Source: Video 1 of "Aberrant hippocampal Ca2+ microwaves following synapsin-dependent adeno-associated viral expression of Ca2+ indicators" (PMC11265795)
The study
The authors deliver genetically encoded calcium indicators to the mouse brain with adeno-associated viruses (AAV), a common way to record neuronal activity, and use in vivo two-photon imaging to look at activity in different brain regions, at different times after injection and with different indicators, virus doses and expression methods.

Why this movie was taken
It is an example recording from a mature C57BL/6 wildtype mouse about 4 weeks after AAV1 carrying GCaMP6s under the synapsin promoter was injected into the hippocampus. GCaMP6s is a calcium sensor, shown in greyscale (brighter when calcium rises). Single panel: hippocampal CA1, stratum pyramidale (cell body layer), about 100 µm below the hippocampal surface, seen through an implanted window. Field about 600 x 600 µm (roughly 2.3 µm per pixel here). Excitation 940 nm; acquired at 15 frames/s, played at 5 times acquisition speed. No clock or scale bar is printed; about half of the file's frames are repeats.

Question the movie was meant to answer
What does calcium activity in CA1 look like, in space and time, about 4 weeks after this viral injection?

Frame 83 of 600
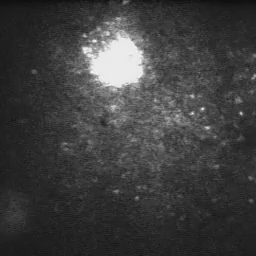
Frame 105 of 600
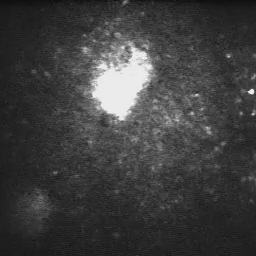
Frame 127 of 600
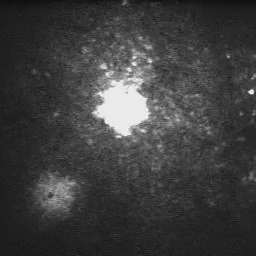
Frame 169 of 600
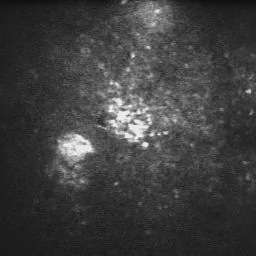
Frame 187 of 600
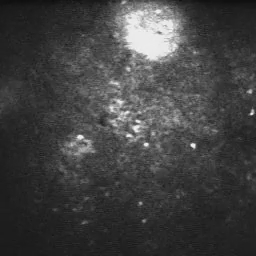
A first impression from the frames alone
The same tissue carries waves in opposite directions. Seen: the second wave enters from the lower-left margin and moves inward. The fifth later runs through largely the same territory and leaves toward that margin. Near the upper margin, the early first-wave haze drifts one way along the edge, while the fourth crosses overlapping ground and veers the opposite way. Inference: direction is set by where a wave starts and by recent history, not by polarised wiring or a fixed sweep of input. This favours local, roughly symmetric coupling.

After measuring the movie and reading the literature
Calcium waves cross one hippocampal patch both ways
In one mouse hippocampus, two slow waves of abnormally high calcium crossed the same patch of tissue about a minute apart in nearly opposite directions, so that one patch is not limited to carrying waves one way.

Mechanism was not tested here, and no firm repeat was found: the claim rests on two crossings of one patch in one mouse. Of six overlapping wave pairs in the movie, one is reversed; the other five differ by medians of 28-66 degrees.

About four weeks after AAV1-syn-GCaMP6s injection, CA1 carries slow, confined, very bright calcium waves, which the source paper treats as an artefact of indicator delivery. Wave 2 enters from the lower-left edge and moves right and up. About 400 file frames later wave 5 comes from the right and leaves toward that same edge.

Where they overlap, local directions differ by a median 156 degrees. Places reached early by one wave are reached late by the other, r = -0.86 to -0.94 whatever onset level or blur is used. A finer test agrees: among 13 bright spots seen in both waves, recruitment order reverses (Spearman -0.69), in 39 of 48 well-separated pairs. Perhaps a third of those matches are chance, and 36 of 49 wave-2 spots found no partner. Fine texture shared by the two waves, after static texture is removed, is well above shifted controls (0.44 against a maximum of 0.14), which favours one shared plane. The image moves by less than a pixel.

The second half of the claim fails as worded. At the top margin, waves 1 and 4 differ by a median 64 degrees; one drifts right, the other left, but both go inward.

Other movies give candidates only: Video 3 (saturated neuropil, perhaps one front returning) and Video 4 (small, weak). Video 5's main pair is not reversed, and Videos 2 and 6 have no overlapping pair.

So this patch was not strictly one-way. Locally coupled excitable tissue fits, but reversal cannot tell synaptic coupling from a diffusing signal, nor exclude an outside drive that itself changes direction. Whether recent history steers the waves is untested. Because the three waves entering from the top all run inward, a regional preference remains possible.

The authors' Fig. 1d holds the same behaviour: among ordered neurons from this field most events run one way and at least one clearly runs the other. The text passages searched do not discuss direction. Elsewhere the principle is familiar: retinal waves are described as having no directional bias, whereas a slow source in 4-AP-treated hippocampal slices always moved one way.

Verdict: a real reversal in one patch, expected of an excitable medium, visible but unremarked in the paper, and of modest interest.

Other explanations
1) Different depths or cell sets overlapping in projection. For: hazy, dim region, no z data, only 13 of 49 spots matched. Against: texture correlation 0.44 after removing static texture, and reversed order in matched spots. About 0.1.
2) A travelling outside drive (CA3 or entorhinal input) that sweeps one way, then the other. For: one recording cannot separate it from lateral spread. Against: smooth, confined, slow fronts, and two waves on separate paths at once (waves 4 and 5). About 0.25.
3) Diffusing potassium, glutamate or a glial signal: also symmetric, so reversal cannot separate it from synaptic coupling; the paper leaves the nature of the calcium signal open. A version of the best explanation.
4) Regional preference with an occasional exception: not excluded; 5 of 6 overlapping pairs agree within about 66 deg, though most share an entry side.
5) Motion, blur, onset criterion or saturation: excluded for the lower-left patch. Under 0.03.

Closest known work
PMC11265795 (opened, source) is nearest: same waves, and Fig. 1d shows reversed order in other neurons of this field. Left as new: the measured direction map of the lower-left patch and the explicit statement of reversal.
PMC5784157 (opened, passages): 4-AP hippocampal slices; the slow moving source always goes temporal to septal (112 of 112 events). Differs: one-way, mm/s, slices, no indicator artefact. It cites a 2006 paper on bidirectional seizure propagation in isolated hippocampus, which I saw only as a citation.
PMC2098868 (opened, passages): retinal wave model; states that retinal waves have no directional bias and start anywhere, with activity-dependent refractoriness. Same principle, other tissue.
PMC4256014 and PMC8055070 (search openings only): retinal reaction-diffusion waves; cortical waves in heterogeneous directions.
Searches for other reports of these microwaves returned only the source; its preprint could not be opened.

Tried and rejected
Top-margin reversal rejected as stated: 64 deg median, about 90 deg at the rim. Motion and onset-criterion artefacts rejected. Firm repeat in Videos 2-6 not established. Refractory steering untestable here. Quiet-window null uninformative. First texture correlation (0.31) could have been static texture; redone with that removed (0.44).

